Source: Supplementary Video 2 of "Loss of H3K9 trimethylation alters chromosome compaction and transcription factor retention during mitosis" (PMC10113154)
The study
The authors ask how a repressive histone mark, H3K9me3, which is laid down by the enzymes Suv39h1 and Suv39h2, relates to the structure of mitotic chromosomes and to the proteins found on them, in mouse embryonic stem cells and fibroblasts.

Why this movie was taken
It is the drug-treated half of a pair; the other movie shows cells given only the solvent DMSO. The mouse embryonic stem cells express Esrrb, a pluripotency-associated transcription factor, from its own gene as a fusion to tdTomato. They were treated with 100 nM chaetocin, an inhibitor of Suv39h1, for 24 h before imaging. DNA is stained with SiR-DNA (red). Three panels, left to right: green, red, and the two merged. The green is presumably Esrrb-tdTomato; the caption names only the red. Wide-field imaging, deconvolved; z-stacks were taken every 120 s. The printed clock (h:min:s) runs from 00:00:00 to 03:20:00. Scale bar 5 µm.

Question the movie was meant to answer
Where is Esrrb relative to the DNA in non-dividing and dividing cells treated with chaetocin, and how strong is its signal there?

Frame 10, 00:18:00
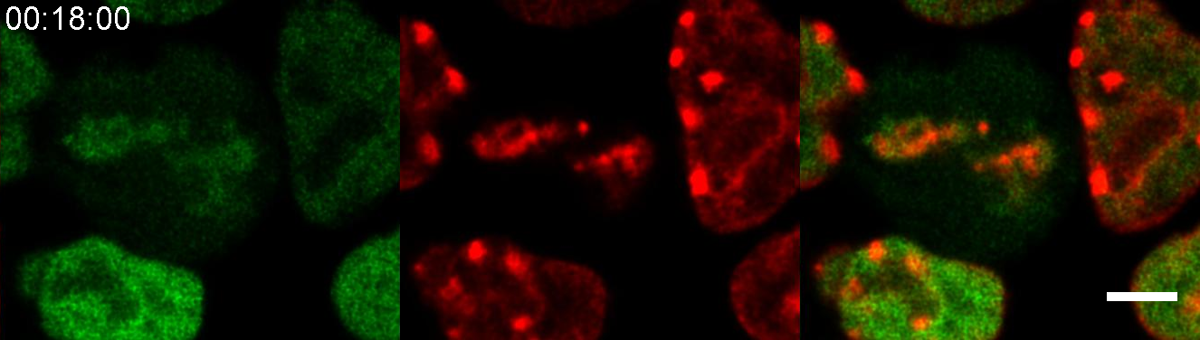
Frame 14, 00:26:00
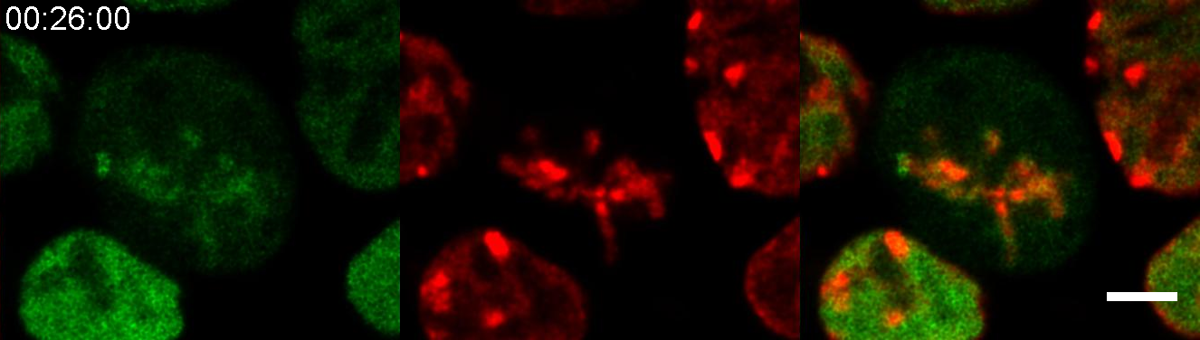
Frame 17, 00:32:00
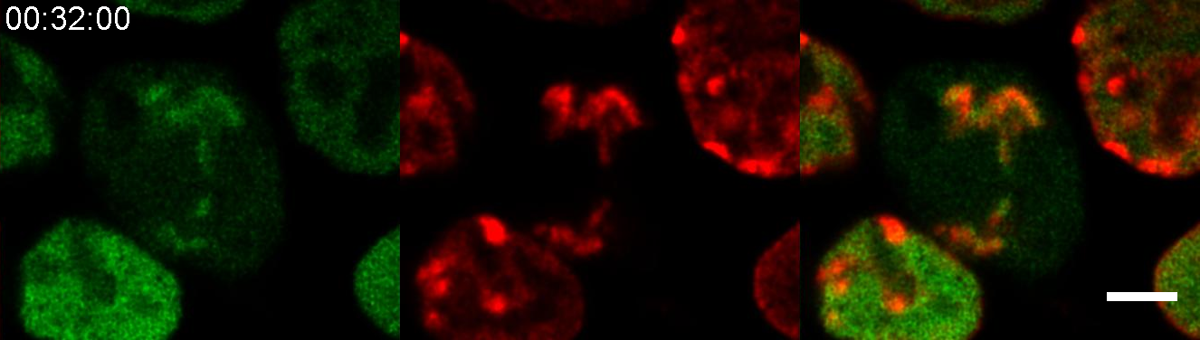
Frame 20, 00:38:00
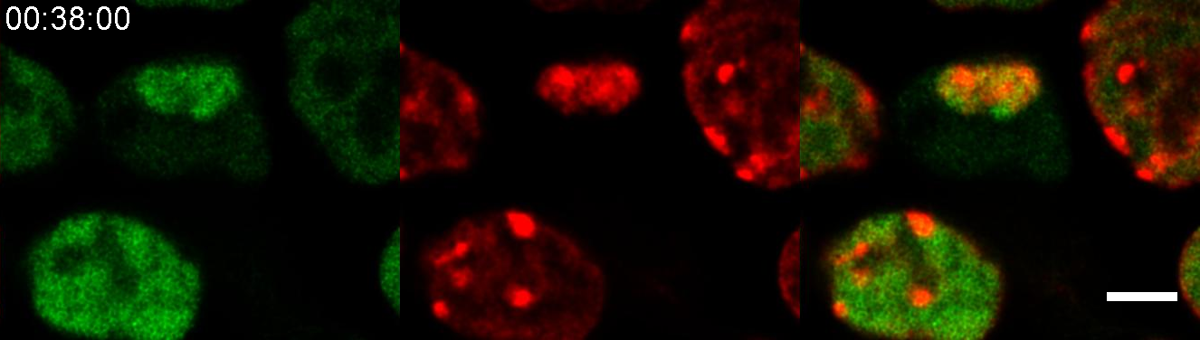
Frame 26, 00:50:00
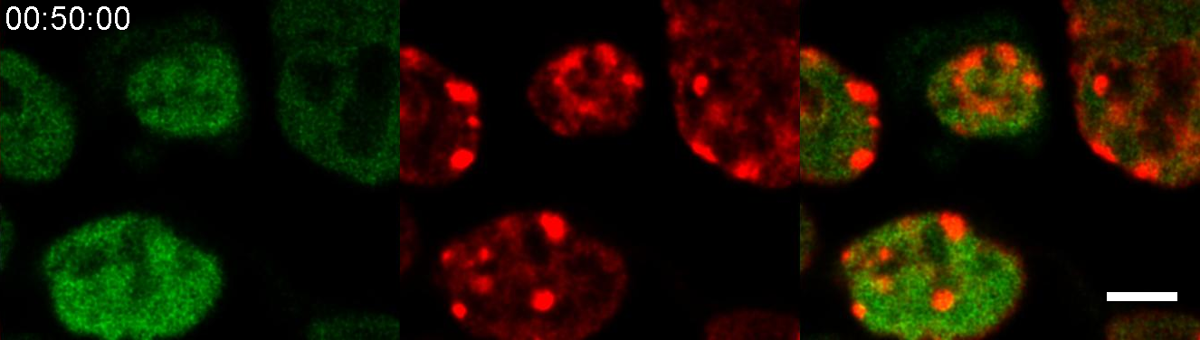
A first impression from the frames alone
Local Esrrb-rich, DNA-dim patches on mitotic chromosomes, including the far end of a trailing arm. Seen: a spot at the plate edge is strong in Esrrb and weak in SiR-DNA in two successive displayed time points. At 00:34 Esrrb extends beyond the visible DNA at the tip of the trailing arm. At 00:38 and 00:40 an Esrrb-rich patch sits where that arm was absorbed. Established: mouse chromosomes are telocentric, and SiR-DNA favours AT-rich DNA, so GC-rich distal arms would look dim. Inference: mitotic Esrrb may be unevenly distributed, with dense binding on particular distal arm segments. The plate spot and the arm tip may or may not be the same locus. A slight channel offset or delay between channels on moving chromatin could mimic this, although the patches do not all lie on the same side of the chromatin.

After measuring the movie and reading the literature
Esrrb outreaches DNA stain at chromosome arm tips
In one dividing stem cell the protein Esrrb stays visible at one end of the chromosome plate and at the tips of one pair of trailing arms where the DNA dye is faint or absent, but the dye's sequence preference or the optics, neither of which could be tested here, may explain this as well as dense local binding.

When a mouse stem cell divides, some Esrrb stays on its chromosomes. In a chaetocin-treated cell the first reader saw places where Esrrb was clear but the DNA dye weak, and proposed dense binding on distal arms. The decisive tests, a base-neutral DNA marker and the raw z-stacks, are not available, so the cause remains open.

The mismatch is real in this one cell. At the left plate end the Esrrb/DNA ratio is 1.9-2.4 in 3 of 5 frames (12-14), against a plate 99th percentile of 0.6-1.0; it is marginal in frame 15 and absent in 11. In frame 18 one arm carries Esrrb at 29 units above cytoplasm where red is below 3, about 1.1-1.4 µm beyond the visible dye. In 3 of 3 frames (19-21) a patch with two to three times the body ratio sits where that arm was absorbed.

A fixed channel offset is unlikely: interphase outlines agree on average to within half a pixel, with single fits up to 3 px off, and the two sister tips in frame 17 point towards each other. A delay between channels could also mirror the tips, but would have to approach the two-minute frame interval to explain frame 18, and the patch persists once motion slows. The true delay is unknown.

At the frame-18 tip Esrrb is only a third of its level on the body; it is mainly the dye that disappears. That favours dim DNA signal over dense Esrrb. Mouse chromosomes are telocentric (established), so trailing arm ends are the distal, less AT-rich parts. Related Hoechst dyes mark AT-rich DNA and leave telomeres unstained. Stacks at 2 µm steps were deconvolved, so tilted arms may be lost sooner in red. In the solvent-control movie one cell has a higher ratio at both plate ends in 6 of 6 frames, so that part is not specific to chaetocin; in the chaetocin plate the same profile is weaker.

Against a purely dye-based account, the plate-end spot and the frame-20 patch are also bright in Esrrb itself, although interphase texture has peaks of similar height. A centroid test failed its surrogate control and was discarded.

The paper measures mean Esrrb inside the dye gate and plots profiles along sorted chromosomes; no arm-tip patch is described in the parts I read or in the papers opened. I regard this as a real mismatch in one cell, most likely dye and optics.

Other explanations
1. Optics (about 20%; may add to the best explanation; untested). Stacks at 2 µm steps, deconvolved; weak green may keep out-of-plane signal that red loses. For: the cell tilts between frames 15 and 17; red background is zero. Against: the excess is one-sided.
2. Dense Esrrb binding on particular distal segments (about 15%; untested). For: the plate-end spot has a high ratio in 3 of 5 frames and high absolute Esrrb in 3 of 5; the patch is bright in frame 20. Against: tip Esrrb is not high in frame 18; n is one cell; the same plate-end bias in the DMSO cell argues for something general.
3. Fixed lateral channel offset (about 1%; tested). Interphase outlines give a median green-red shift of 0.1 and -0.25 px, SD 1.3-1.7 (12 fits on 3-4 nuclei; single fits range from -3.0 to +1.9 px), and the sister arms in frame 17 point opposite ways.
4. Delay between channels (about 4%; only indirectly tested). The chromatin moved about 17 px in 120 s between frames 17 and 18, so a 15-20 px gap needs a delay near the whole interval. The patch persists in frames 20-21 at 4-7 px per frame. A delay would also give mirrored sister tips, so frame 17 does not exclude it.

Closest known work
Nearest: PMC10113154 (source; opened). It plots Esrrb against DAPI along sorted chromosomes (Fig. 6b). Same: uneven Esrrb relative to an AT-favouring dye. Differs: fixed, isolated chromosomes and no arm-tip claim. Left as new: in 1 live cell, Esrrb visible beyond the dye at one pair of arm tips and a high ratio at one plate end.
PMC10948359 (opened by keyword): ESRRB-tdTomato coats mitotic chromosomes in live ES cells; no sub-chromosomal patches in the passages read.
PMC5156526 (opened by keyword): live ES cells with H2B-GFP and Halo-tagged factors including Esrrb; whole-chromosome enrichment only in the passages read. It has the base-neutral marker this movie lacks.
PMC6353955 (opened by keyword): mitotic binding of 501 factors, ESRRB intermediate; its Hoechst-based spatial analysis is in interphase.
PMC6385482 (opened by keyword): Hoechst conjugates mark AT-rich DNA and telomeres lie outside the stained regions; supports the dye explanation.
PMC4600740 (SiR-Hoechst; opened by keyword): the passages returned did not test base bias in mouse chromosomes.

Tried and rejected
Whole-mass centroid offset of green against red: it points to the midzone in both DMSO sisters (0.2 to 4.9 px, frames 35-38) and in the chaetocin daughter (3-8 px). A surrogate of red plus local cytoplasm gives much of the same offset, and a larger one than the real data in both DMSO sisters of frame 35 and one of frame 38, so this came out against using it as evidence. DMSO values after about frame 40 are affected by segmentation, as are the edge gaps of +15 and +18 px in chaetocin frame 24. Direct cross-correlation of mitotic channels mixes registration with biology. The interphase mask shift of about +4 to +7 px in y came from a box cutting the nucleus and was replaced by the ray fit in a check. Left-end values for frames 11-16 in a check caught a neighbouring nucleus and were replaced by a check. A check stopped after frame 11. The other mitosis in the main movie leaves the field and was not scored.

